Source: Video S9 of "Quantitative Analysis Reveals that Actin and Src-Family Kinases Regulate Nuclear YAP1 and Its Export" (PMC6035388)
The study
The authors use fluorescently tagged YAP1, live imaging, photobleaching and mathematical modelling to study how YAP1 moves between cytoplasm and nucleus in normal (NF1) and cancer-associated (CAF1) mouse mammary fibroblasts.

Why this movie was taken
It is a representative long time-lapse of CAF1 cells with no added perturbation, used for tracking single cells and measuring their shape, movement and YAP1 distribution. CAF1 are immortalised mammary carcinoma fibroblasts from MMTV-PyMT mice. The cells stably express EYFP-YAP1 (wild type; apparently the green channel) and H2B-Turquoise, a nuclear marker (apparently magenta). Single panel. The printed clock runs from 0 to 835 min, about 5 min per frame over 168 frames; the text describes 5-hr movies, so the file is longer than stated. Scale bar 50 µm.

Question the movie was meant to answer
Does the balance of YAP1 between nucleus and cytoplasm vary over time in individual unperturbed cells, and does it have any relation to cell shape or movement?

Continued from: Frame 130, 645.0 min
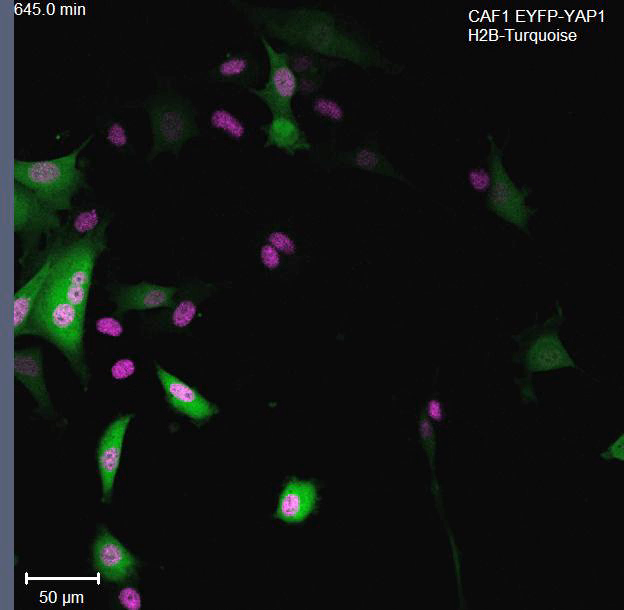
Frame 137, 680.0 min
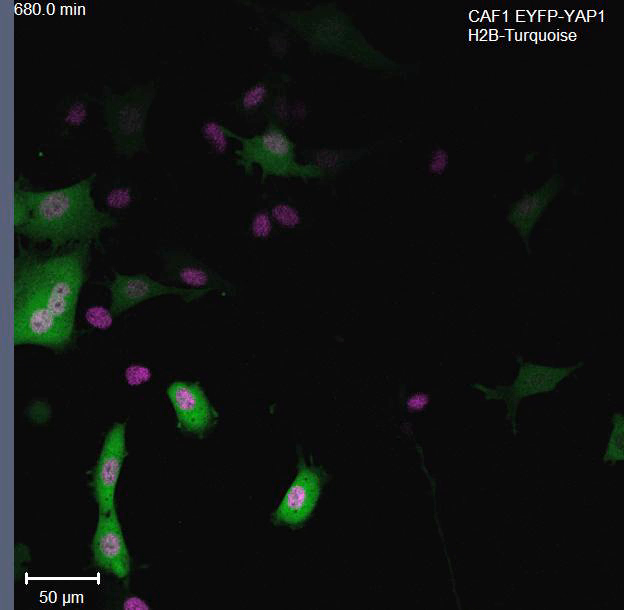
The departing CAF1 cell completes its reversal. Its rounded front opens into a spiky lamella by 660 min and its old upper process withdraws by 670 min; the nucleus follows the new front, and the cell then branches toward weak expressers on both sides. Its nuclear and cytoplasmic EYFP-YAP1 dim together, but H2B fades in its neighbours too, so a focus change could contribute and export cannot be inferred.

Below, two YAP1-bright cells join end to end: a gap at 655 min is bridged by 660 min and thickens into a broad neck by 680 min. This resembles cytokinesis, but the order of events shows contact formation. At the right, a weak expresser meets an incoming edge cell around 660 min, separates by 675 min and extends processes away, consistent with contact repulsion.

The compact daughter elongates and sends out a spiky protrusion, while the cluster's bright cell retracts its tail. YAP1 stays in both compartments, so repolarisation again brings no clear shift.

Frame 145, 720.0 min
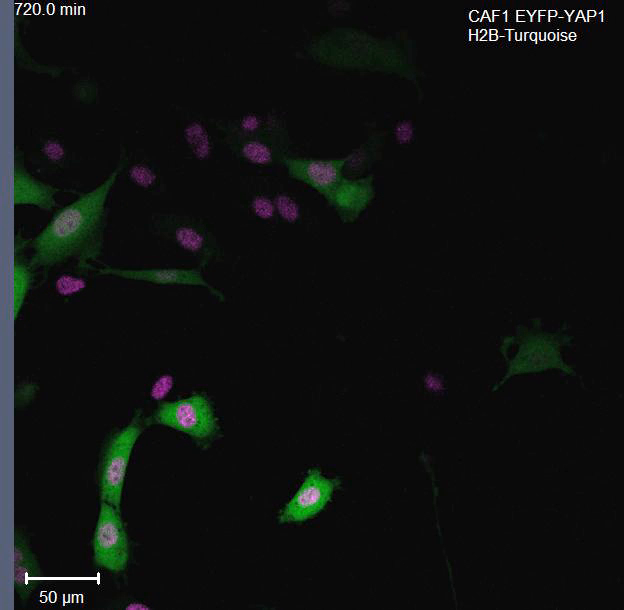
The turning CAF1 cell now commits to one direction, and its nucleus travels more than 35 µm in 40 min, fast for a fibroblast. It stretches between a forked front and a thin rear process until 705 min. The rear is gone by 715 min and the front condenses into a swollen lobe, fitting tail release and contraction pulling the body forward.

In the cluster, a broad polygonal cell becomes a spindle, leaving thin retraction fibres, and its YAP1 balance moves toward the nucleus: the apparent nuclear-to-cytoplasmic ratio rises from about 0.95 to 1.2 by 710–720 min. Nuclear signal increases while the cytoplasm and H2B stay nearly level, so net import or retention is likelier here than thickening. Its weakly expressing neighbour also stretches, and its nucleus elongates along the same axis but dims in both markers, so export cannot be inferred.

The compact daughter pivots and reaches the end-to-end pair by about 715 min, though only a narrow bridge remains by 720 min. A cleft sharpens between the paired cells, supporting adhesion rather than cytokinesis. The right-hand weak expresser exchanges long processes for a broad, spiky lamella, with no clear nuclear YAP1 gain.

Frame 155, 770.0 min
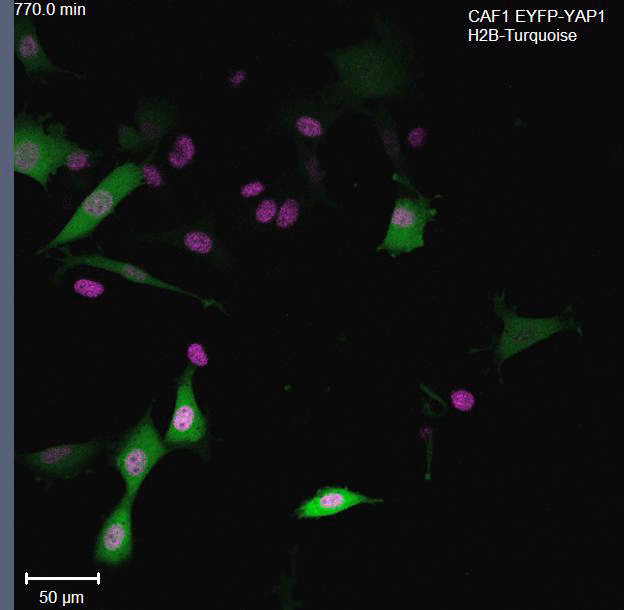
The turning CAF1 cell keeps to its new direction, its nucleus travelling about 60 µm in 50 min. Its swollen front opens into a spiky lamella by 735 min, and its body shortens behind it by 745 min; finger-like ruffles dominate at 760 min, and the cell is compact by 770 min. This fits repeated actin protrusion, adhesion release and contraction. A weakly expressing nucleus behind it moves the same way, perhaps dragged by contact, then stops. Despite this speed the migrator's nuclear-to-cytoplasmic YAP1 ratio only wavers around 1.

The compact daughter broadens its contact with the end-to-end pair, then sends a process to the weak expresser above by 760 min. The pair's junction draws into a smooth neck by 755 min as the upper cell shifts toward this daughter, probably under tension. The daughter's YAP1 moves toward the nucleus, its ratio rising from about 0.75 to 1.0 as nuclear signal grows and the nucleus widens, so nuclear compaction is not the cause.

The isolated bright cell extends and partly withdraws a process, then settles into a spindle. The cluster's spindle loses its broad front by 770 min and brightens most in the cytoplasm, so its ratio falls from about 1.2 to 0.9; thickening or cytoplasmic retention could explain this.

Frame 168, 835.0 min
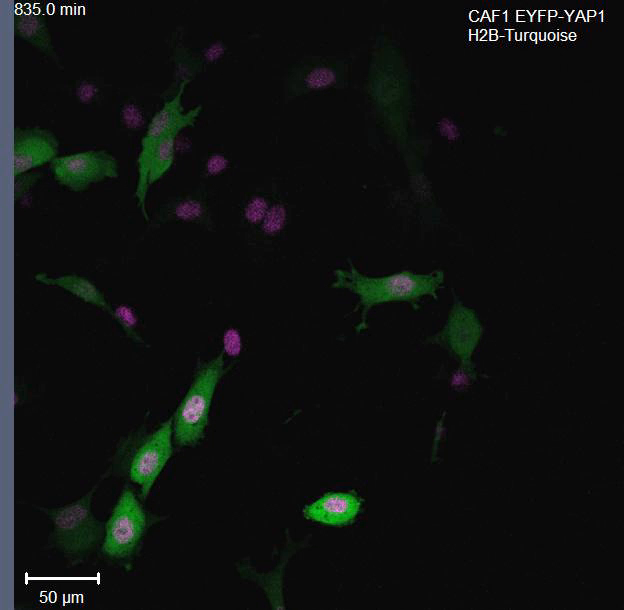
Two neighbouring YAP1-bright CAF1 cells divide almost together, temporarily removing their nuclear-cytoplasmic partition. The long cluster cell is a sphere without a distinct nucleus by 775 min, shows a faint chromatin bar resembling a metaphase plate at 780–785 min and is two bodies by 790 min. The edge cell rounds by 785 min, and two nucleated cells are visible there by 815 min. YAP1 overlaps H2B again as the nuclei reappear, and both pairs quickly spread; the edge pair draws apart by 835 min. The cluster cell's brightening at 770 min may therefore have been early mitotic rounding.

The fast migrator fans out a ruffled front until 810 min, then turns sideways by 815 min as it nears the right-hand weak expresser; repulsion is possible, but no contact is visible before the turn. Its nuclear-to-cytoplasmic YAP1 ratio dips to about 0.8 at 785–795 min and returns to about 1.05 after the turn. The compact daughter and the end-to-end pair align, and the pair's neck shortens, then narrows.

Interphase expressers keep YAP1 in both compartments, but not at a fixed balance: the daughter's ratio climbs to about 1.3 by 820 min while the isolated bright cell stays near 0.8. Mitosis remains the only abrupt reset.

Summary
YAP1 distribution reflects the balance of import, export and binding; from other work, cell tension and LATS signalling tune it. These unperturbed CAF1 cells kept changing their mechanical state. Neighbours collapsed at 65–95 min, re-spread by 165 min and broke apart at 210 min. Another collapse, at 290 min, was followed by blebbing and recovery. Others advanced by protrusion, tail release and contraction: one nucleus moved about 60 µm between 720 and 770 min. Cells often turned or retracted after contact, suggesting contact inhibition of locomotion. Interphase expressers kept YAP1 in both compartments, but the apparent nuclear-to-cytoplasmic ratio drifted smoothly, mostly between about 0.7 and 1.3. Much of the brightening in contracted cells and dimming in spread ones fits thickness. Mitosis was the abrupt interruption, around 260–305 and 775–815 min: rounded cells lost a distinct nucleus, YAP1 filled them, and it overlapped H2B again as daughter nuclei re-formed.

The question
Yes for variation over time; no consistent relation to shape or movement. In the separating pair the ratio rose from about 0.7 at 120–140 min to 1.0–1.1 by 205 min; in one partner nuclear YAP1 increased while cytoplasm dimmed and H2B and nuclear area held steady. That cell's ratio then fell to 0.85 by 250 min as it became a migrator. A cluster cell and a compact daughter gained nuclear YAP1 at 680–720 and 720–770 min. Such changes take tens of minutes. Fast migration at 720–770 min left the ratio near 1, and among isolated cells its relation to area, elongation and speed was weak or differed in sign. In other work, unperturbed epithelial cells also show spontaneous YAP fluctuations (PMC7486942). Single-plane imaging leaves thickness and focus as partial explanations, so weak links with shape are not excluded.

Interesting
1. Two H2B-bright nuclei first appear together at 215 min, overlap at 245–275 min and stay beside each other until 835 min. They may be one binucleate cell after failed cytokinesis, but no division was seen to produce them. Confidence is moderate, since the cell outline is nearly invisible. A membrane marker would distinguish it from adhering sisters.

2. Both daughter pairs from the divisions at about 285–295 min stayed joined until 500–530 min, then shortened as their necks broke. Adherent human fibroblasts usually finish abscission in 2–3 h, and mechanical force can complete it (PMC5823655). Traction may have done so here, or the sisters may simply have adhered. Midbody and ESCRT-III markers, dye exchange and laser cutting of the neck would test this.

3. The collapsed cell was a sphere without a distinct nucleus at 295–310 min, showed rod-like chromatin at 320 min and re-spread by 360 min with divided or lobed chromatin. It probably failed cytokinesis or missegregated its chromosomes. A third nucleus later seen in its outline came from an overlapping neighbour. Confidence is high for recovery, moderate for mitotic error. Three-dimensional imaging with a cell-cycle reporter and an envelope marker would decide.

